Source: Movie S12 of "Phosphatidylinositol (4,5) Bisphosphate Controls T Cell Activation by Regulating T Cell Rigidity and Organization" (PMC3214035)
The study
The authors change PIP2 production in primary mouse T cells, mainly by overexpressing PIP5K enzymes, and test how this affects T cell shape, receptor distribution and signalling during contact with antigen-presenting cells (APCs).

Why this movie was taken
It is the control for the T cell receptor (TCR) imaging, with no change to PIP5K. Primary 5C.C7 TCR transgenic T cells expressing TCRζ-GFP (printed TCRξ in the caption) meet CH27 B cell lymphoma APCs with 10 µM MCC agonist peptide, at 37°C. The paper describes its movies as DIC on top and, below, a top-down maximum projection of the GFP fluorescence in rainbow false colour (blue low, red high). The two frames supplied show only a grey, DIC-like image, so it is unsure whether the fluorescence panel is in this view. Frames are 20 s apart; no clock or scale bar is seen. The paper does not say which cell in the frames is which.

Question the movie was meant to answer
How does a control T cell behave on meeting an APC, and where is its TCRζ-GFP over time?

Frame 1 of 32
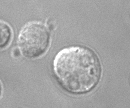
A T cell tests other cells by touch: its TCR, whose ζ chains carry the activating signal inward, must bind MCC peptide on MHC class II at the surface of a CH27 B cell. In T cells generally, binding triggers calcium release and actin remodelling within a minute or two; the T cell flattens against the APC, and receptors gather at the interface as an immunological synapse. PIP2 in the plasma membrane feeds this response, as the substrate of PLCγ and as an anchor for actin regulators. This control, with PIP5K unaltered, sets the normal timing of contact and TCRζ-GFP redistribution.

At this moment no couple has formed between the two whole cells in view: a strip of open medium separates them, and neither is flattened toward the other. The larger cell, with its vesicle-filled cytoplasm, is probably the CH27 APC. The smaller one is probably a T cell; it is round, with small protrusions at two nearly opposite sides, which could be probing extensions, a trailing uropod or blebs. Its rounded body gives no clear sign of a direction of crawling. A third cell lies close beside it, cut off by the field edge. This transmitted-light view cannot show where TCRζ-GFP is.

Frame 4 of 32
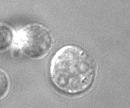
Still no T cell–APC couple forms between the two whole cells over this first minute, but new contacts are becoming possible as cells settle and drift. Between the last two frames (20 s), an intensely bright, blurred body with dark flanks appears in the gap beside the probable T cell. It is probably another cell sinking from above, refracting light out of focus, so it is not evidence of TCRζ-GFP clustering. If it is a T cell, landing there could start a contact.

The probable T cell loses its protrusion on one side within 20 s, and later shows small, faint projections on the side nearer the large cell; probing is possible, but sustained spreading is not seen. The opposite round body stays put as the cell edge shifts away, so it is more likely a detached fragment than the uropod I suggested. The probable APC moves slightly closer, its granules shifting together as if it were rolling, which needs no TCR signalling.

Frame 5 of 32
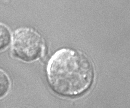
The first physical link between the probable T cell and the probable APC may now be forming, although their bodies have not come closer. A thin, faint sheet or process runs from the smaller cell's near side to the large cell's edge, where open medium lay 20 s ago. The large cell shifts toward it, but the smaller cell's body moves back against its neighbour by about a quarter of its diameter, so the spacing between bodies grows by roughly a tenth. The sheet could therefore be an actin-driven lamellipodium reaching for the APC, which would carry TCRs to MCC–MHC before the bodies meet, or partly membrane left spanning the gap as the body withdrew. The large cell stays rounded, so a broad, flattened synapse has not formed, and touch alone does not show that the TCR has signalled.

The bright body has gone, and a granular cell now abuts the neighbour at the field edge. The original T cell may have shifted there as the body left, or the sinking cell may have landed and displaced or overlapped it. In the second case, the crescent facing the APC could be the original cell's margin rather than a lamellipodium. TCRζ-GFP remains unseen.

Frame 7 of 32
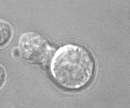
The probable T cell has now coupled to the probable APC. It first brings a pointed side to the large cell's edge, then within the next 20 s pushes out a broad, textured protrusion that meets the APC along a wide front, with its round body behind. It has also left its neighbour at the field edge. The protrusion's edges run into the body, which favours a lamellipodium over the overlapping cell I considered, though overlap is not excluded.

The speed and direction suggest actin polymerisation aimed at the contact. In T cells generally, TCR binding and LFA-1 adhesion drive this through Rac and Arp2/3, with membrane PIP2 helping to anchor actin regulators, and the wider contact lets more TCRs reach MCC–MHC. The APC stays round, so the T cell is the one deforming. The small round body behind the T cell barely moves as the cell advances, so a detached fragment still seems likelier than a uropod. TCRζ-GFP accumulation and signalling cannot be seen here.

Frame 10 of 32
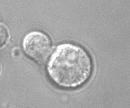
The T cell consolidates the couple over this minute, drawing its body in behind the protrusion so that the cell now sits close against the APC. The stretched neck shortens step by step and the coarse, ruffled texture smooths out, while the contact stays about as wide as before. This suggests that spreading has given way to compaction. Actomyosin tension pulling against LFA-1–ICAM-1 adhesion probably does this, since T cells generally hold synapses this way, giving TCRs a stable surface on which to keep sampling MCC–MHC.

The APC also shifts slightly toward the T cell, and its facing edge becomes straighter, so my earlier view that only the T cell deforms needs amending: both now seem to yield at the interface. The small round body stays in place as the T cell's rear pulls clear of it, which makes a detached fragment rather than a uropod nearly certain. The timing would suit TCR clustering, but TCRζ-GFP is not visible here.

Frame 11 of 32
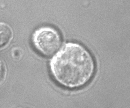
The T cell finishes drawing itself up against the APC. In 20 s it takes in the remaining neck and the thin skirt at one end of the contact, becoming a compact, rounded cell with one flattened side on the APC. The cell bodies now sit closer together, and the interface is short and fairly straight, perhaps slightly narrower than before. This extends the compaction I described, probably through cortical actomyosin contraction as the lamellipodium retracts while adhesion holds. A lasting synapse should keep this flattened face.

The T cell also swings about 12 degrees around the APC, and the APC's internal texture turns the same way by a similar or slightly larger amount, so the pair turns together rather than the T cell sliding along the contact. A link strong enough to pass on rotation is thus in place as soon as the T cell compacts. The APC and the field-edge cells also shift the same way while the fragment barely moves, so drift may contribute, but the T cell travels farthest. Its thicker, more contrasted rim suggests a taller, rounder body, though a focus change could add to this. Whether TCRζ-GFP has concentrated at the interface cannot be seen.

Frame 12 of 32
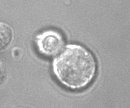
The T cell keeps its hold on the APC and rounds up further instead of spreading or crawling off. The two bodies sit slightly closer, and the bright rim that marked the APC's edge along the contact has faded, leaving a grey zone of much the same width. This fits tighter apposition of the two membranes, as adhesion and cortical tension would produce, although a small focus change could also hide that edge. The couple shifts together while the fragment stays put, so the cells seem to be mechanically linked.

At the T cell's pole away from the APC, a short pointed projection now stands out. It could be a small uropod or a retraction remnant, and it would fit a cell polarised along the contact axis, but one frame cannot rule out a bleb. The sharper inner ring may outline the nucleus in a taller, rounder cell, or be refraction from that shape. TCRζ-GFP is still not visible, so receptor clustering remains untested.

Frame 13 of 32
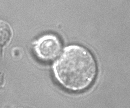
The couple stays intact and turns as a unit again, now back the other way, so adhesion at the interface resists sliding. The T cell swings about 6 degrees around the APC, while a bright granule near the APC's far edge, the APC's texture and the T cell's rear projection turn the same way by about 8 degrees. The small difference is near the limit of what can be read, so this favours whole-pair rotation over the T cell crawling along the APC. The change of direction within a minute speaks against steady directed crawling. The static fragment argues against stage drift.

The T cell remains compact and rounded. Its narrow rear projection persists and looks slightly longer, which weakens the bleb idea and fits a small uropod or retraction fibre. Bright patches of the APC's edge return along the contact, so the fading I read as tighter apposition was probably partly focus or tilt.

At the field edge, one cell now has a thin stalk toward its neighbour, possibly a trailing uropod or membrane tether. TCRζ-GFP remains unseen.

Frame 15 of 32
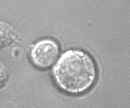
The couple holds, but its two cells no longer turn as one rigid body. Over 40 s the APC's edge granules travel around its rim farther than the T cell swings, while the T cell's rear projection lags behind its shifting body. This weakens my whole-pair rotation reading: the APC probably rolls partly beneath a deformable, adhesive interface, perhaps with the projection held by a substrate tether. No medium opens between the cells, so adhesion, probably LFA-1–ICAM-1, still seems to hold.

The T cell stays rounded and its projection fades, favouring a retraction fibre over a stable uropod. Its inner ring widens almost to the cell edge, so it was probably refraction rather than the nucleus; slight flattening or a focus change could explain this.

At the field edge, the stalk disappears from view, and mostly in the last 20 s the upper cell extends a ragged, granular margin toward the couple, possibly actin-driven ruffling. TCRζ-GFP remains unseen.

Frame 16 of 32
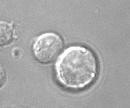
The couple survives being carried through the medium, which is a useful test of its adhesion. Both cells move by similar amounts, with almost no change in their spacing and only a few degrees of turn, and the APC's edge granules travel with it. The APC therefore shows little of the independent rolling I suggested last time. A faint floating particle, if it is the same one, moves the same way, so a current probably carries a couple only loosely attached to the glass, and the fragment stays because it is stuck. This need not be T cell crawling.

The T cell stays round, but its thick rim and dark surround weaken while the APC's remain strong. It may be flattening slightly or tilting in depth; a lower body would reverse the earlier rounding.

At the field edge, the upper cell's ragged margin withdraws within 20 s, leaving short spikes, probably retraction fibres or filopodia, so that ruffling was transient. TCRζ-GFP remains unseen.

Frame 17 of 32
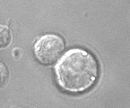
The couple holds, and the APC now yields more clearly to the contact. Its side facing the T cell is straighter and ends in a sharper corner where the interface meets free membrane, while the rest of the cell stays round. Adhesion, probably LFA-1–ICAM-1, spreading membrane against membrane under cortical tension would do this; a passive tilt of the pair could contribute. The T cell neither spreads further nor crawls off, and its outline stays compact, so the further flattening I suggested is not supported. A faint fringe persists at its rear, probably a retraction remnant.

The APC moves somewhat farther than the T cell, its edge granules travelling together with little rotation, yet cell spacing hardly changes. The field-edge cells and the candidate floating particle move differently from the couple, weakening my idea of a shared current.

The upper field-edge cell becomes smoother, with one long, thin spike remaining, consistent with a retraction fibre. TCRζ-GFP remains unseen.

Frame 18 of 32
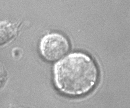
The T cell keeps its grip while swinging about 15 degrees around the APC, with the spacing between cell bodies unchanged. Its rear fringe turns the same way, but the APC's edge granules turn mostly less, so the T cell probably rolls or slides partly along the interface while adhesions renew. The APC's flattened side and corner stay facing the T cell through this swing, which favours deformation by the contact over the passive tilt I allowed for.

The T cell's outline becomes smaller and rounder and its thick rim and dark surround return, so the slight flattening after frame 15 was transient or partly focus. Cortical actomyosin tension could round it up. The bright APC edge along the contact fades again, compatible with closer apposition, but it has come and gone before.

At the field edge, the upper cell changes from smooth to tapered, pushing a spiky margin toward the couple. This renewed protrusion, probably actin-driven, suggests probing in cycles. TCRζ-GFP remains unseen.

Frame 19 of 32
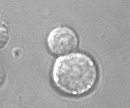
The couple now turns largely as one mechanical unit, with the contact holding the cells in register. The T cell swings nearly 20 degrees further around the APC in 20 s, while body spacing hardly changes. Most of the APC's edge granules and the corner beside the contact turn the same way by roughly similar amounts. This weakens the rolling or sliding I favoured last time: adhesion, probably LFA-1–ICAM-1, seems to transmit most of the rotation. Whether cell traction or fluid flow drives it is unclear, but the stuck fragment argues against a stage shift.

The T cell keeps its rear fringe and a contact of similar width. Its outline grows slightly and its dark surround thins, so it may relax a little, though focus could do this. The APC edge brightens again along the interface, further weakening fading as a sign of tighter apposition.

At the field edge, the upper cell loses its tapered, spiky front and draws away, so this probe was also short-lived. TCRζ-GFP remains unseen.

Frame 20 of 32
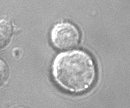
The couple keeps turning as one unit, though more slowly. The T cell swings about 7 degrees further around the APC, and the APC's edge granules rotate the same way by a similar amount, supporting adhesive coupling over sliding.

The interface itself may be relaxing slightly. The T cell becomes smaller and rounder, its body sits a little farther from the APC's, and the APC's sharp corner beside the contact softens into a curve. Cortical tension rounding both cells could do this, but thicker rims on both suggest that focus contributes. No clear medium opens between them and the contact stays about as wide, so this is not detachment. The persisting rear fringe gives no sign of crawling away.

At the field edge, the upper cell again sends fine spikes toward the couple, probably actin-based filopodia or retraction fibres, extending the probing cycles. Its lower neighbour also shifts inward, so drift may help carry them closer. TCRζ-GFP remains unseen.

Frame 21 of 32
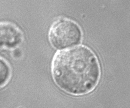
The couple is intact, and the T cell is still flattened against the APC along a broad front, so the relaxation I suggested last time was probably mostly focus. The focal plane has clearly shifted, as the APC's edge granules flip from bright to dark in nearly the same places. The new plane shows a thin, almost straight interface about three-quarters as wide as the T cell, with sharp corners where both membranes meet. Cells merely touching would stay rounded there; adhesion, probably LFA-1–ICAM-1, must be balancing cortical tension. The pair hardly turns, so its rotation has nearly stopped.

The T cell's rear fringe now looks like a thin membrane cap, perhaps a small uropod or retraction remnant. Inside the APC, a ring-shaped body could be a nucleolus or a vacuole.

At the field edge, the upper cell swaps its spikes for a broad, smooth front nearer the couple and touching or overlying the fragment, by spreading or drift. TCRζ-GFP remains unseen.

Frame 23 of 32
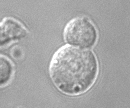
The couple starts turning again, slowly at first and then about three times faster, as a single mechanical body. Over 40 s the T cell swings roughly 25–30 degrees around the APC, and the APC's edge granules and the dark spot at the T cell's rear turn the same way by similar amounts. The stall I noted last time was only a pause. The contact, probably held by LFA-1–ICAM-1, transmits the rotation without visible slipping; the driving force, cell traction or flow, remains uncertain.

The T cell keeps a contact about three-quarters of its width, but one end of the interface now looks stepped, as if it bulges slightly into the APC. Local actin-driven pushing could do this, as could overlap revealed by the turn. The rear cap is less distinct.

At the field edge, the upper cell's smooth front turns ragged, then tapers to a point toward the couple. It leaves the fragment in place, so it had not captured it. TCRζ-GFP remains unseen.

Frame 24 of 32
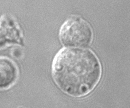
The couple reverses: having swung forward for 40 s, the T cell now goes back about 12 degrees around the APC in 20 s, undoing roughly half of the last step. The dark spot at its rear and the APC's edge granules turn back the same way by similar amounts, about 11 to 13 degrees, so the contact still transmits rotation without clear slip, whichever way the pair is driven. A T cell crawling steadily along the APC would not send both cells backwards together. The reversal fits a couple turned as one body by fluctuating forces, such as flow or changing attachment to the glass, although alternating cell traction is possible.

The interface is straight again, still about three-quarters of the T cell's width. The step I considered a possible local push into the APC has gone within 20 s, so it was probably overlap or tilt, although a brief actin-driven push that relaxed cannot be excluded. The thin cap at the T cell's rear is distinct again, supporting a persistent small uropod or retraction remnant whose visibility depends on orientation and focus.

At the field edge, the upper cell withdraws its pointed front, leaving a sharp corner beside the stationary fragment, so this probe too was short-lived. TCRζ-GFP remains unseen.

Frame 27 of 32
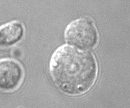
The couple holds and the T cell swings forward again after its reversal, but now it moves over the APC as well as turning with it. It swings about 13 degrees around the APC in 40 s and then stops, while the APC's edge granules turn only about 3 to 6 degrees over the minute. The T cell's rear spot turns about 25 degrees about its own body, suggesting partial rolling with some reshaping while adhesions renew, so the rigid coupling of recent notes no longer holds.

The T cell also settles slightly closer, and one end of its contact dips into the APC, making the interface oblique and bent. Because this lasts two frames, I favour a real local push, probably actin-driven, more than I did for the earlier step, although tilt remains possible. The rear fringe now runs along one flank.

At the field edge, the upper cell rounds up, spreads over the fragment with a tall spike, then rounds up again. This is probably protrusion and retraction, perhaps exaggerated by focus changes. TCRζ-GFP remains unseen.

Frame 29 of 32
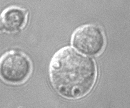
The couple stays together, and the T cell starts swinging around the APC again, about 9 degrees in the first 20 s and 4 in the next. The APC's edge granules turn roughly half to two-thirds as far, so adhesion transmits part of the motion while the T cell probably rolls or slides along the contact. The T cell rounds up as it does so, probably through cortical tension, and its rear spot disappears, perhaps by turning out of view.

The local dip into the APC flattens into an oblique, straighter interface, so the push I favoured was brief or partly tilt. The two-thirds-width contact shows no detachment. The APC granules' altered rings point to a focus change.

At the field edge, the upper cell raises a tall, thin spike, then shortens it to a point and moves away from its neighbour. The neighbour moves to where the fragment lay, covering or displacing it, so its attachment is no longer certain. The couple drifts the opposite way, arguing against a stage shift. TCRζ-GFP remains unseen.

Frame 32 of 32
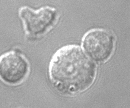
The couple lasts to the end of the movie, about 8 minutes after contact, still without stable coupling in angle. The T cell first tips back about 3 to 5 degrees and elongates, then swings forward about 17 degrees in 20 s and 7 more in the next. The APC's edge granules follow the reversal but turn only about 10 degrees overall, so the T cell probably rolls or slides while adhesions renew and pull the APC along. Cell spacing stays nearly constant. The interface blurs, then returns as a curved line, perhaps through overlap or focus. The T cell ends round, and its rear spot reappears, supporting my idea that it had turned out of view.

At the field edge, the upper cell stretches, becomes triangular, then lobed, and moves wholly into view. If it is the same cell, its earlier probing has become migration, probably actin-driven; open medium still separates it from the couple. A small dark body, probably the fragment, shows again at the neighbour's margin almost where it lay before, so the neighbour seems to have covered it rather than carried it off. The contact fits a lasting synapse, but shape alone cannot show TCRζ-GFP clustering or signalling.

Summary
A T cell detects antigen by contact: in T cells generally, TCR binding to MCC–MHC and LFA-1 adhesion reorganise actin, spread the T cell on the APC and gather receptors at a synapse. Here, the probable T cell and the larger probable CH27 APC are separate at 0:00. A thin process may bridge them at 1:20 (frame 5), and by 2:00 (frame 7) a broad, probably actin-driven protrusion meets the APC. The T cell then draws in its neck and becomes compact with one flattened side by 3:20 (frame 11), probably through actomyosin tension against adhesion. This order fits other work on the same cell pair, where actin projections make the early interface deep and folded and it later becomes flatter without a significant change in diameter (PMC4523204). The APC also yields, with a straighter facing side and sharp corners (frames 17 and 21). From about 5:20 the T cell swings a net 100 degrees or so around the APC, with a pause (frame 21) and two reversals (frames 24 and 30). The APC itself turns about two-thirds as far, so the pair partly rotates as one and partly rolls or slides, while their spacing hardly changes. The couple persists to 10:20. Meanwhile another cell from the field edge repeatedly extends and withdraws, and probably migrates into view.

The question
The movie answers this partly. For behaviour, the control T cell couples to an APC, spreads, compacts within about 80 s and keeps a broad contact for over 8 minutes, neither detaching nor crawling away. Frames 5–11 show contact and compaction, frame 21 shows the flattened interface most clearly, and frame 32 shows persistence. The paper's actin-GFP control (Movie S8) also shows a neck drawn in to a compact, lasting contact, so this course is not peculiar to this couple. Cell identities are inferred from size and texture, and two couples cannot define typical control behaviour. For TCRζ-GFP, the movie answers nothing in this view: no fluorescence is visible, so receptor clustering, its timing and its position are unknown. A lasting contact fits a synapse but does not show TCR signalling.

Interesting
1. The couple rotates while adhering. The APC's granules sometimes match the T cell's swing, even through a 12-degree reversal (frames 22–24), and sometimes lag (frames 24–32). Adhesion may alternate between holding and renewing. In the Movie S8 control the couple stays within about 17 degrees over nearly 13 minutes, so a lasting contact does not need such swings. I am confident of the swing, but not of its cause, since traction, flow or rolling could contribute; the reversals argue against steady crawling. Three-dimensional tracking of both membranes, with LFA-1 or myosin inhibition and fixed APCs, would test this.

2. The APC deforms at the contact. Its flattened side and corners (frames 17 and 21) suggest a balance of adhesion and tension; the brief dip in frames 26–27 could be a local T cell push. I am fairly sure of the flattening, and unsure of the dip because tilt could mimic it. Membrane labels for each cell, an F-actin reporter and APC stiffening would separate these.

3. The field-edge cell probes in short cycles before moving. Spikes and broad margins come and go within about 20–40 s, then it becomes lobed (frame 32). It may be a searching T cell, with moderate confidence for protrusion but low confidence for identity. Lineage labels, peptide-free APCs and Arp2/3 inhibition would test whether antigen matters.

